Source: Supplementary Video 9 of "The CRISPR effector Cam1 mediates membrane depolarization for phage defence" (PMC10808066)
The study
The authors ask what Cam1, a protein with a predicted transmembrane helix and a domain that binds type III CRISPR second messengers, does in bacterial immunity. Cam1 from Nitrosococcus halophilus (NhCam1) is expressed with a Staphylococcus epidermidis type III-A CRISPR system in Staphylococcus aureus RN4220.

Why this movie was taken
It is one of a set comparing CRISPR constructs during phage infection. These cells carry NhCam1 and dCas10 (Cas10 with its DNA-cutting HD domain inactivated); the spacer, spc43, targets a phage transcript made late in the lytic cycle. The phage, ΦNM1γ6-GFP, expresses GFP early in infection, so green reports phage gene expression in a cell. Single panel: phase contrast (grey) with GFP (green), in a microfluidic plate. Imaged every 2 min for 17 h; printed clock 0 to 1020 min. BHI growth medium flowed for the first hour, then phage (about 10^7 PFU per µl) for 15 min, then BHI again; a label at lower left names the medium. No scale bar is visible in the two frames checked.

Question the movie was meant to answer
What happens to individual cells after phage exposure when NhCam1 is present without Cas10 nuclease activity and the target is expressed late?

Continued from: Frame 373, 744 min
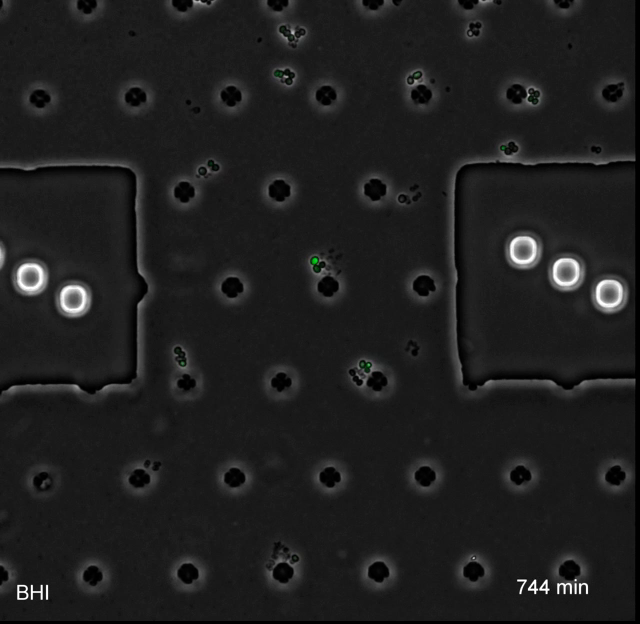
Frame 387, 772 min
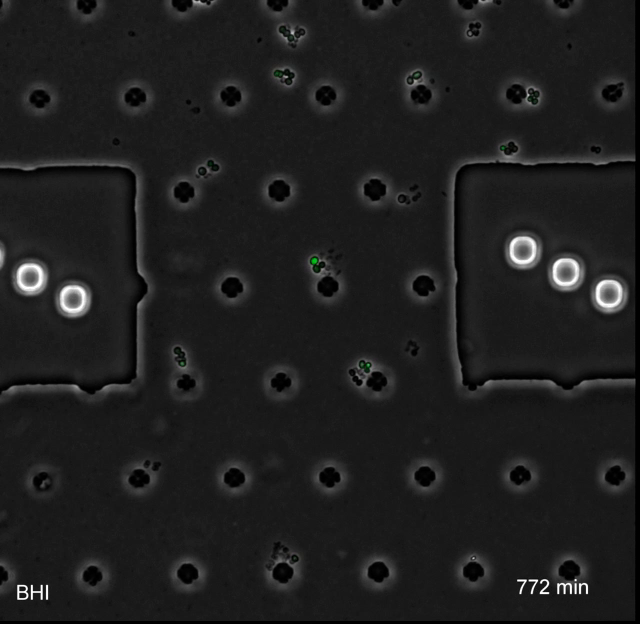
The infected survivors remain arrested. Over these 28 minutes, about one normal *S. aureus* doubling in rich medium, no coccus clearly divides, bursts or newly expresses GFP. The same cells hold their places in every cluster, now more than 11.5 hours after phage washout, and small GFP differences stay within flicker. The shared decline seen by 744 min has therefore slowed almost to a stop. An uneven pace common to the clusters fits bleaching or imaging conditions better than envelopes failing one by one.

The brightest coccus between the chamber blocks still retains GFP, so its envelope still holds protein, while the ring-like, GFP-negative bodies neither regrow nor break up further. A small dark body appears by 762 min just above the left chamber block, where no cell had been. Without a parent beside it, it is probably a drifting cell or remnant that settled, not a division product.

Lasting Cam1 depolarisation and death with an intact wall remain equally compatible with this standstill.

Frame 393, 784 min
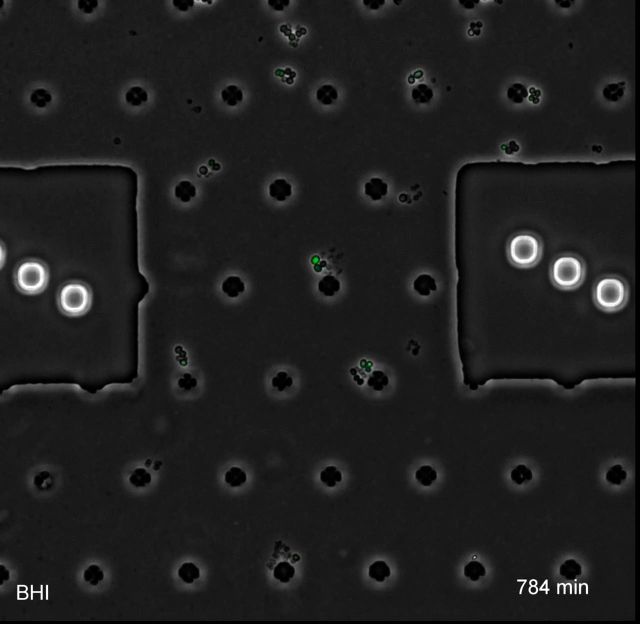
The infected survivors remain arrested: over these 12 minutes, less than one normal *S. aureus* doubling in rich medium, no coccus divides, bursts or newly expresses GFP. Every cluster keeps the same cells, now almost 12 hours after phage washout. Any GFP loss is within flicker, as expected if the pool is only slowly bleaching or turning over. The brightest coccus between the chamber blocks and the pair in the cluster below it still hold GFP, so their envelopes have not ruptured.

The GFP-negative bodies neither grow nor break up further, including the one that settled above the left chamber block by 762 min. That body has stayed put without dividing or lighting up, so it shows no sign of being a growing newcomer or a fresh host for phage. The interval adds duration to the standstill but does not separate lasting Cam1 depolarisation from death with an intact wall.

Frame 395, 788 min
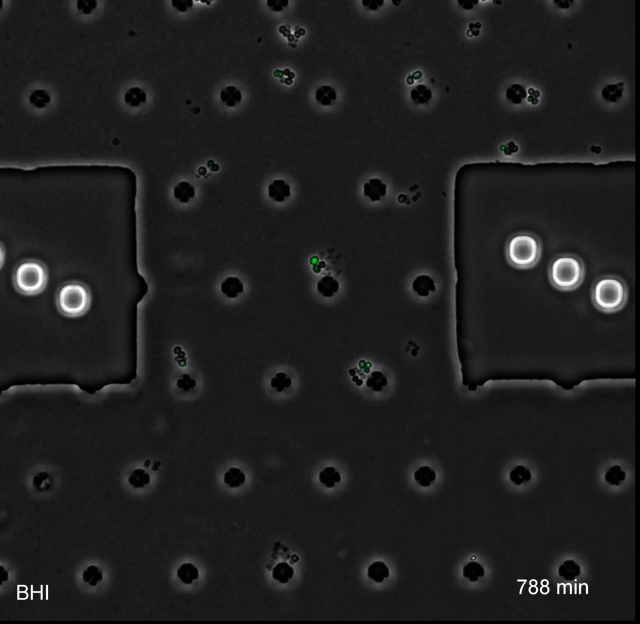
The infected survivors remain arrested: over these four minutes no coccus divides, bursts or newly switches on GFP. Every cluster keeps the same cells, and the GFP-positive ones, including the brightest coccus between the chamber blocks and the pair in the cluster below it, hold their signal within flicker. Because earlier lysing cells emptied within a few minutes, this steadiness argues against any envelope failing now, but it does not show that the membranes are energised.

The ring-like and dark GFP-negative bodies also stay put without growing or breaking up. Four minutes is far too short to test for growth, so this interval only extends a standstill of almost 12 hours after phage washout. Lasting Cam1 depolarisation, a stalled infection and death with an intact wall all remain possible.

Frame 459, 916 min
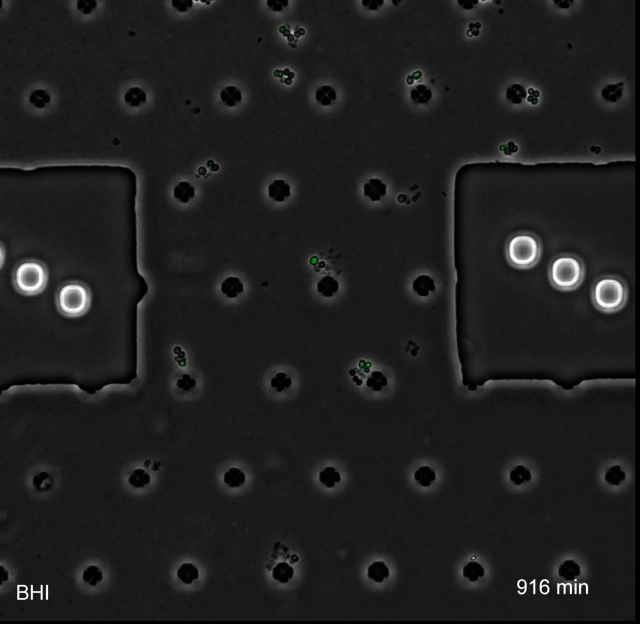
The infected survivors still neither divide nor regrow, about 14 hours after phage washout, yet arrest gives way in one more cell. In the cluster between the chamber blocks, a weakly GFP-positive coccus just below the brightest one is intact at 884 min, loses its GFP by 892 and becomes a dark body that thins to faint debris by 916. GFP loss followed by breakdown in place indicates envelope failure or lysis rather than detachment by flow. Because it comes so long after infection, slow autolysis of a dead or de-energised cell is as plausible as phage endolysin.

Elsewhere GFP keeps declining slowly: the brightest coccus dims, and one in the cluster above the left block drops almost to background with its body intact. One already positive coccus in the top cluster brightens abruptly at about 796 min and then fades again; a step within minutes, without growth, is more likely a change in its position or focus than new synthesis. No dark cell switches on GFP. A dark body that settles between the blocks at 812 min neither grows nor lights up, and is probably a drifted cell or remnant.

Lasting Cam1 depolarisation could explain this inactivity, but these cells show no sign of recovery.

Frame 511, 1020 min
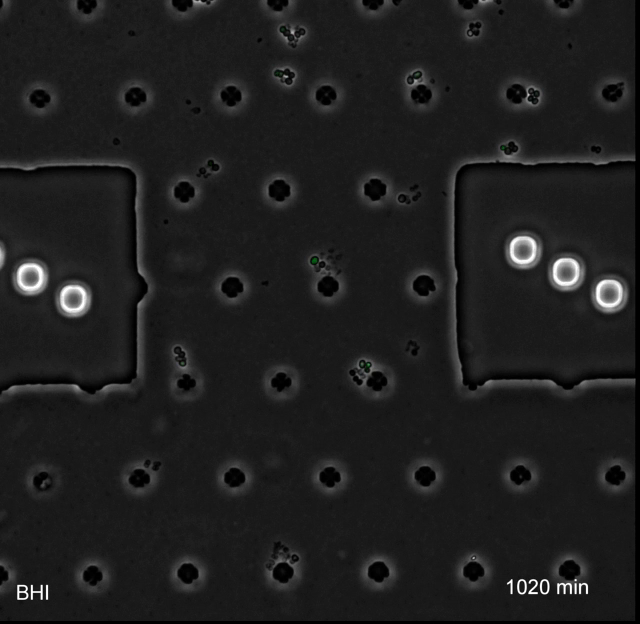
The infected survivors end the movie, nearly 16 hours after phage washout, still arrested but continuing to fail singly. In the small cluster by the upper corner of the left chamber block, a rounded coccus whose GFP had faded to background hours earlier is still full-sized at 990 min and a small dark remnant by 994, while its neighbours stay in place. Its sudden shrinkage suggests that the pale, GFP-negative body had kept an intact envelope until then. So late a collapse fits autolysis of a dead or de-energised cell as well as delayed phage lysis. In the short chain beside the same block, the lowest coccus drops almost to background with its body retained, probably through bleaching or leakage.

A few cells, including the brightest coccus between the blocks, still hold dimming GFP. None divides or newly expresses it, and a dark body arriving by 1008 min probably drifted in.

Overall, late targeting let early phage expression proceed; many cells lysed and others stopped growing without recovering. Cam1 depolarisation could explain that arrest, but undivided GFP-positive cells also persist for hours in a companion recording without a targeting spacer, so showing it needs membrane-potential measurements and matched counts with and without active Cam1.

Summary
The type III-A complex should sense a late phage transcript and make cyclic oligoadenylates that activate NhCam1. With dCas10, phage DNA is not cut by the HD domain. Most clusters grew in BHI for the first hour. Phage early genes switched on after exposure, with GFP absent at 74 min, first visible at about 82 min and present in most clusters by 88 min. The first infected cells were lost at 104 to 108 min, more by 128 min, and many more, at staggered times, by about 230 min. Others stayed intact without dividing for up to nearly 16 hours in fresh medium. Their GFP faded, largely in step across clusters, consistent with little new synthesis plus bleaching or other shared imaging effects. Single cells still failed late: a lone coccus at 256 min, two at the upper edge by 548 min, one between the chamber blocks at about 892 min and another at about 994 min. No cluster regrew. Cam1 depolarisation could hold survivors in arrest, but stalled infection or death with an intact wall would look alike.

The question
Partly answered. With NhCam1, without Cas10 nuclease activity and with a late target, infected cells express early phage genes and then follow two paths. Many lyse, seen by comparing 128, 152 and 232 min; others stay intact but neither divide nor recover, seen at 512, 744 and 1020 min. Protection of individual cells is therefore incomplete, and no recovery of the population is visible in this field.

The movie does not show that Cam1 causes the arrest or reduces lysis. In the companion recording without a targeting spacer, cells also burst from about 120 min, about half of the peak GFP-positive area remains at 206 min, as here, and some GFP-positive cocci stay intact and undivided to its end at 720 min. These are single small fields, so a modest Cam1 effect could be missed. In the companion recording with spc43, NhCam1 and active Cas10, a GFP-negative colony spreads from about 440 min, but that field began with many more cells. Other work reports that at high phage dose Cam1 signalling alone does not save the culture and Cas10 nuclease is also needed [PMC12715507], which fits the lack of regrowth. Cam1 is reported to depolarise the membrane [PMC12642688]; this movie has no readout of that, or of viability.

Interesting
First, neighbouring cocci, probably clonal, meet opposite fates: in the central cluster most lyse while one keeps GFP to 1020 min. Phage dose, infection timing or second-messenger level could set this. The difference is clear, its cause unknown. Test by varying multiplicity of infection and following GFP alongside a depolarisation dye.

Second, a lone coccus grew without dividing from the start, an hour before phage arrived, so phage did not cause its failure to divide. After GFP appeared at about 120 min it swelled further, then burst between 254 and 256 min, far later than most cells. Its abnormal state or large size, a late infection, or immunity may have delayed lysis. I am confident of the sequence, but it is one cell. Test by measuring cell size, septum formation and lysis time in many infected cells, with and without Cam1.

Third, losing GFP and losing the cell body are separate events. One coccus near the bottom went dark by about 248 min, stayed round for some ten minutes, then shrank, as if it leaked before its wall failed. Another, by the left block, faded to background by about 490 min but kept its full size until it collapsed at 990 to 994 min, so its pale, ring-like look probably did not mean an emptied cell. I am sure of these sequences, less so of the causes. Test with propidium iodide, a membrane-potential dye and endolysin-deficient phage.

